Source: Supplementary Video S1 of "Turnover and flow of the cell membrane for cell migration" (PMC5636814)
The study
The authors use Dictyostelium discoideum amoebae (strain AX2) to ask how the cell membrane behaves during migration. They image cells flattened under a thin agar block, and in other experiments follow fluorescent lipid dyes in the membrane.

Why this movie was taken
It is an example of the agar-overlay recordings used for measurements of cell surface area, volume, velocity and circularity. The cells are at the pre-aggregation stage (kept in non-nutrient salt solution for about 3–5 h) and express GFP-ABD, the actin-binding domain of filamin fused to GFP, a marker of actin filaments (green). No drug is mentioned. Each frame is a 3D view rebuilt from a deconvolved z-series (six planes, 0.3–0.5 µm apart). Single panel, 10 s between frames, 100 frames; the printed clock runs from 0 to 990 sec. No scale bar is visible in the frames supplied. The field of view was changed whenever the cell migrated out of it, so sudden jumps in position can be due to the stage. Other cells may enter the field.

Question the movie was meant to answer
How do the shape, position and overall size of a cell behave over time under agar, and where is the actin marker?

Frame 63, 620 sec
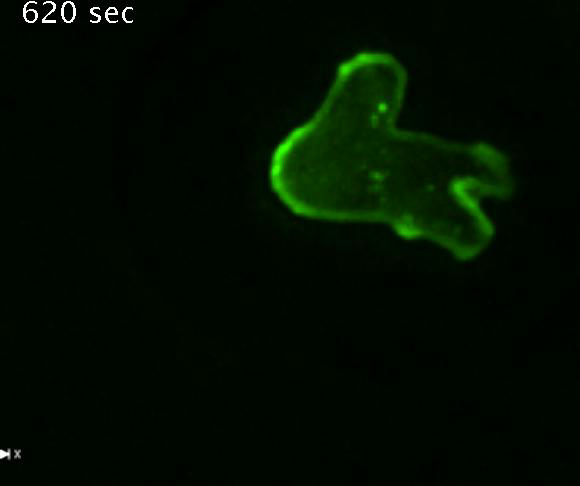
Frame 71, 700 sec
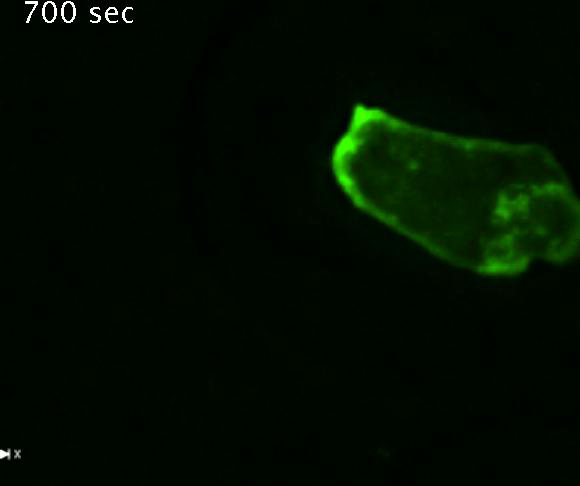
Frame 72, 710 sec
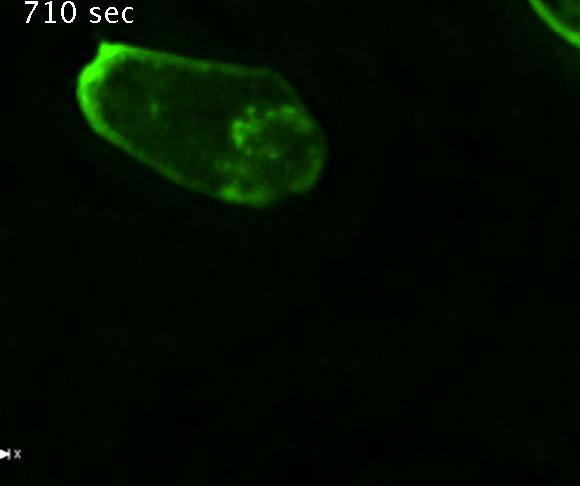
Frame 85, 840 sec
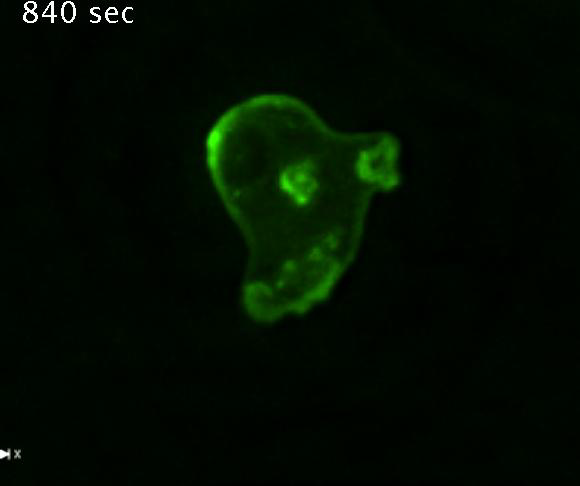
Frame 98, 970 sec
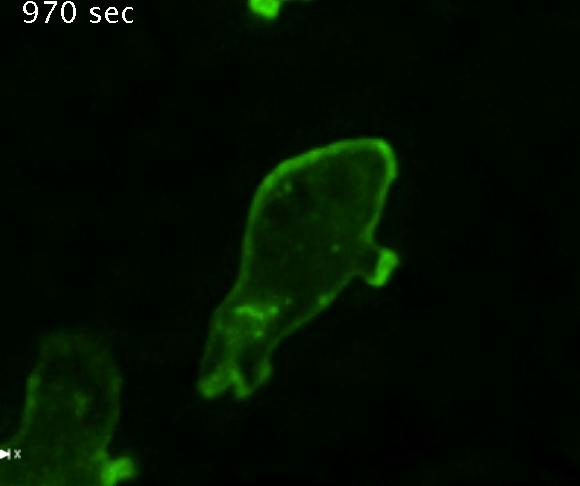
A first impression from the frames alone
Two losing fronts pass through the same stage: a smooth rounded tip encloses a compact actin cluster, which then appears deeper in the cell. Seen: the projection that is ragged and actin-rich at 560 sec has a smooth round tip with internal clusters at 590, and a thick tip cortex with foci deeper in the lobe at 620. The second projection has a filled ring at 870, a flared tip at 900, a smooth thin-rimmed tip around a bright cluster at 930, and no tip cluster at 960. Inference: the front may internalise its ruffle or cup as it shuts down, which would remove membrane exactly where the cell retracts. A bleb-like expansion past old actin, or simple collapse of a ruffle, could give the same sequence. No lumen or fluid uptake is visible. The first losing front (120-160 sec) shows no clear cluster, so this is not universal.

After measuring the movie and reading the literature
Actin clears from two stalled cell arms
In one crawling amoeba, two of about eight arms that stopped advancing gathered their ragged actin into a compact cluster behind a smooth tip and then lost it; an actin patch also appeared deeper in each, but the frames do not show that the cluster travelled there or carried membrane inside.

A Dictyostelium cell flattened under agar keeps extending arms that compete. The question was whether losing arms swallow their actin-rich edge. Uptake itself cannot be tested: there is no membrane dye, fluid marker or depth, and frames are 10 s apart.

The stage described exists in 2 of about 8 stalled arms, counted by eye in one cell. In the first, a ragged ring at 540–570 s condenses behind a smooth outline, and the tip is empty at 600 s. Bright tip pixels go 832, 717, 519, 0, while the axial edge moves 2 px. In the second, a filled ring breaks into foci, gathers behind a thin rim at 920–940 s, and is almost gone at 950 s. In both, the rim brightens (72 to 131; 62 to 118) and the arm retracts 38 px from its furthest point.

The stage does not mark losing arms. Across the movie, protrusions with a bright inside and dim rim lost area within 30 s in 4 of 33 protrusion-frames, all from the second arm, against 35 of 97 others. Most other stalled arms keep a bright solid tip, and the timing of clearance against retraction differs between the two.

Inward movement is not shown. In the first arm the deep patch exists at 590 s while the tip cluster is still in place about 40 px away. In the second, a tip remnant remains at 950 s when a diffuse patch appears about 50 px away for one frame. Against my reading, tip loss and deep gain are similar in the first arm, and two deep patches by coincidence have a chance of about 4% under the one stricter detector that sees both. Fast transfer is therefore not excluded.

A bleb needs membrane advance. The second arm gains 1 px or less as actin detaches; the first still gained 578 px of area, so there a bleb is only unlikely. Cup closure is possible: rings that close, or constrict and fail, are known in this species, but no lumen is seen in the clusters. The simplest account is a ring that contracts and disassembles near the tip, after which a cortex forms on the rim. One interior ring contracts similarly.

The paper does not report it. Fig 2E skips both stages, Fig S1 does not address it, and the text assigns uptake to the rear. I rate it a new example of known actin ring behaviour, with uptake at the front as an untested possibility at about 17%.

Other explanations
1. Closure of a macropinocytic cup, actin-coated vesicle moving in (about 25%). For: a ring with a dark centre at 540 s (minimum 11, cytosol median 43, background 6; one frame, and it may be an open gap); matching loss and gain in lobe 1; cup closure is established in this species. Against: no lumen in the clusters (a fixed box over the old hole reads 59, 63, 51 at f57–59), no vesicle followed, tip and deep patches coexist, lobe 2 amounts do not match, and the authors describe greatly reduced pinocytosis at this stage.

2. Bleb past an old cortex (about 7%). For: lobe 1 gains 578 px net during f58–61, advancing 3–4 px per frame locally. Against: lobe 2 does not advance while actin detaches; the authors saw blebs only during initial pressing.

3. Substrate-attached actin wave or foci leaving the lobe (about 10%). For: fixed spots and ring patterns. Against: no travelling band resolved; dorsal and ventral faces cannot be separated.

These leave about 3% for other causes.

Separate question, whether the deep patches are coincidence: first detector 29% per site and time, but it counted tail cortex. Stricter detectors give 20%, 13% and 11%; only the 20% one detects both patches. Two of two is then about 4%, with post-hoc choice, so coincidence is not excluded but I no longer favour it clearly (about 40%).

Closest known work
Nearest: PMC7614961 (opened, passages). Dictyostelium cups close at lip or base; cups can fail, with the signal and then F-actin fading, or constrict without closing; a pseudopod can be turned into a cup. Same: ring contraction and fading. Differs: light-sheet with PIP3 reporter, no agar, not tied to a losing front in the passages read. Left as new: only that two stalled arms in one flattened, starved cell show such a sequence before retracting.

PMC2851664 (opened, passages): ring-like actin waves on the substrate face resemble phagocytic cups. Differs: no retracting lobe in the passages read.

PMC6375592 (opened, passages): bleb, actin scar, new cortex under agarose. Same: old actin inside, new cortex on the rim. Differs: needs membrane advance, absent in lobe 2 and slight in lobe 1.

PMC7616836 (opened, no match for the search terms) and PMC5813501 (opened, nothing useful returned): reviews, known from abstracts only.

PMC7007555 (abstract only): pressure favours blebs.

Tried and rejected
- Stage as a marker of losing: came out against. 4 of 33 stage-like protrusion-frames retract within 30 s versus 35 of 97 others.
- Direct transfer of the cluster: not supported by centroids.
- Bleb: rejected for lobe 2; unlikely but not excluded for lobe 1.
- Third case, lower lobe 330–400 s: inner actin clears but the edge stays bright, and the deep patch grows from an earlier faint spot; the cell touches the frame bottom.
- Left front 50–160 s: keeps a dense cap.
- Other stalled projections (190–330 s, 360–530 s) shrink as solid bright tips, except an upper-right one that turns smooth at 320 s with no enclosed cluster.
- Chance rate 29%: too high because tail cortex was counted; replaced by 11–20%. The a check detector missed the f60 patch by its edge limit.
- The fixed-threshold mask fragmented the cell; a closed mask with stable area was used.

